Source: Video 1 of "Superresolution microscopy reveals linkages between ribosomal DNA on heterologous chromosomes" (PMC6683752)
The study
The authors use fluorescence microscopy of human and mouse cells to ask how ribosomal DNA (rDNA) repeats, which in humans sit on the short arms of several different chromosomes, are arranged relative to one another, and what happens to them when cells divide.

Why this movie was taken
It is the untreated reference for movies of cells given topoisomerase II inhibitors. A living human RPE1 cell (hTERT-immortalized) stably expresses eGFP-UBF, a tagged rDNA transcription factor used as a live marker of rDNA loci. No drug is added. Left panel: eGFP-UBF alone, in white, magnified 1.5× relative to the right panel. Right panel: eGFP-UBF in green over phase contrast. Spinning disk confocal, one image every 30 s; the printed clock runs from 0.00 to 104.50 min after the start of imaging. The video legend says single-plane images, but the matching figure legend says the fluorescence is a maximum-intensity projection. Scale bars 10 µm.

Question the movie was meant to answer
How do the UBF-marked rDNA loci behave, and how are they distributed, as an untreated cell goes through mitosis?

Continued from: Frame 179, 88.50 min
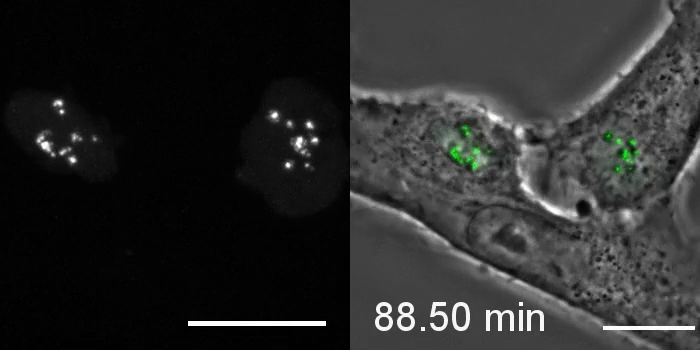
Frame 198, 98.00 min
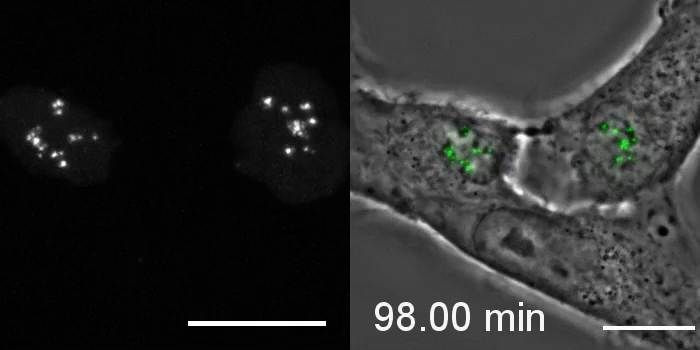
The daughters stay tethered while spreading as early G1 cells. The dark bar between them is clear again by 90–91.5 min and at 98 min forms a beaded line about 4 µm long, so its fading at 88.5 min was not abscission. It is probably a midbody with flanking bridge, although an adjacent dark body may contribute. The notch beside it smooths into one concave free margin as the cells spread around it. Changing folds in the thin zone favour a ruffling lamella over bare substrate.

The rDNA behaves differently in the two nuclei. The angular daughter's set shifts about 1 µm with its UBF haze, its layout and central group intact. In its sister, the arc moves outward and resolves into separate beads, about 0.7 µm farther from the outlying focus; this weakens the earlier regrouping reading for that nucleus and suggests mobile, decondensing chromatin. Some foci coincide with small phase-dark patches, perhaps nucleoli forming at individual loci, but no large nucleolus like the neighbour's has assembled.

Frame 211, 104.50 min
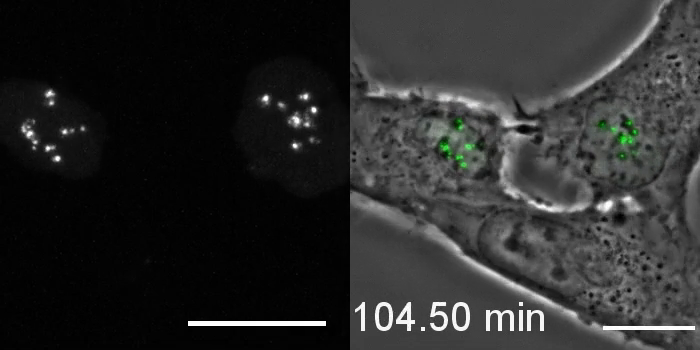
The daughters end the movie as spreading early G1 cells that are probably still tethered, with their rDNA in separate neighbourhoods. The thin zone between them clears at 100 min. A focus shift accompanies that step, but the angular daughter's margin then goes on rounding into a bright, continuous edge around an open gap by 102–103 min. Its lamella has probably retracted, as actomyosin contraction overtakes protrusion.

The beaded line becomes one spindle-shaped dark body with tapered ends by 99 min, before that shift, so the adjacent dark material was probably not part of the midbody. A thin spike beside it at 104.5 min may be a filopodium or debris; abscission is not shown.

The sister's foci and UBF haze shift together by about 0.7 µm, and the angular daughter's nuclear outline looks clearer. Foci still coincide with small phase-dark patches, which fits local nucleoli, but similar dark dots lie over the angular daughter's nucleus away from any focus, so the match is only suggestive. Other work places nucleolar assembly first at individual active arrays, with fusion during early G1 (PMC7229746). Some 67 min after anaphase became visible, each daughter has inherited a similar rDNA set, without visible UBF bridges, but no large shared nucleolus has formed.

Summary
A dividing human cell must compact its rDNA, free sister arrays from one another and move them with their chromosomes. In probable prophase (0 min), UBF marks some two dozen beads in loose groups, probably former nucleolar neighbourhoods. Within about 4 min condensation packs them into roughly ten foci, which converge as chromosomes congress into a metaphase-like plate by 21.5–25.5 min. Several foci resolve into matched pairs about 0.7 µm apart, the sister arrays, held together until 36 min. Between 36.5 and 37 min nearly all split, probably after separase cleaves cohesin. The sets reach 7.5 µm apart by 40 min and about 12.4 µm by 48.5 min, slowing as they go. The furrow begins near 42 min and narrows the bridge to about 2 µm by 48.5–50 min. The daughters then re-spread. UBF-coated chromatin broadens from about 52–54 min, and by 61 min nuclear UBF has risen relative to the cytoplasm, suggesting decondensation, nuclear reassembly and import. By 104.5 min both nuclei look like early G1, with separate rDNA foci near small phase-dark patches. A probable midbody still joins the cells.

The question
The movie answers clearly for visible rDNA in this one cell. Loci compact into discrete foci, gather centrally while congressing, then split almost together into two roughly equal, approximately mirrored sets of seven or eight foci (37–40 min). No UBF-marked strand spans the midzone or furrow (40–50 min), and the foci remain distributed in separate neighbourhoods afterward (69 and 104.5 min). The companion inhibitor movies show that the marker can reveal failure: with ICRF-193 the UBF foci stay together on one side of the furrow, and with dexrazoxane they string out through it with faint threads between them. The answer is partial for topology: fine or UBF-free DNA links would be invisible, foci cannot be assigned to chromosomes, and overlap makes counts approximate. The count is close to the eight acrocentrics with substantial rDNA reported in RPE1 (PMC7229746). One cell cannot show how typical this is.

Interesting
1. Daughter rDNA layouts start approximately mirrored (40 min) but differ by 104.5 min. Sister nuclei may inherit positions, then lose them through local chromatin movement and whole-nucleus turning. The divergence is fairly certain, the cause is not. Three-dimensional tracking of several chromosome-specific loci, with and without actin or microtubule disruption, could test it.

2. No large shared nucleolus appears 67 min after visible anaphase, although the neighbour has a dark nucleolus. Small phase-dark patches at foci suggest that nucleoli form locally before fusing, as described in other work (PMC7229746), but similar dark dots also lie away from foci. Confidence is moderate for delayed fusion and low for local nucleoli. Imaging UBF with fibrillarin and nucleophosmin for longer, plus nascent rRNA labelling and Pol I inhibition, would test both.

3. Long sister arms faced each other across the midzone at 40 min with about 1 µm between their tips, then retracted. A small bud of UBF haze later points from one daughter's nucleus toward its sister, perhaps the same kind of arm enclosed by the new envelope. Simple arm length could explain this, or a transient UBF-free DNA link; I favour length, with moderate confidence, because focus changed around 40 min. Labelled histones plus PICH or BLM, which mark ultrafine bridges, and a lamin marker would distinguish them.

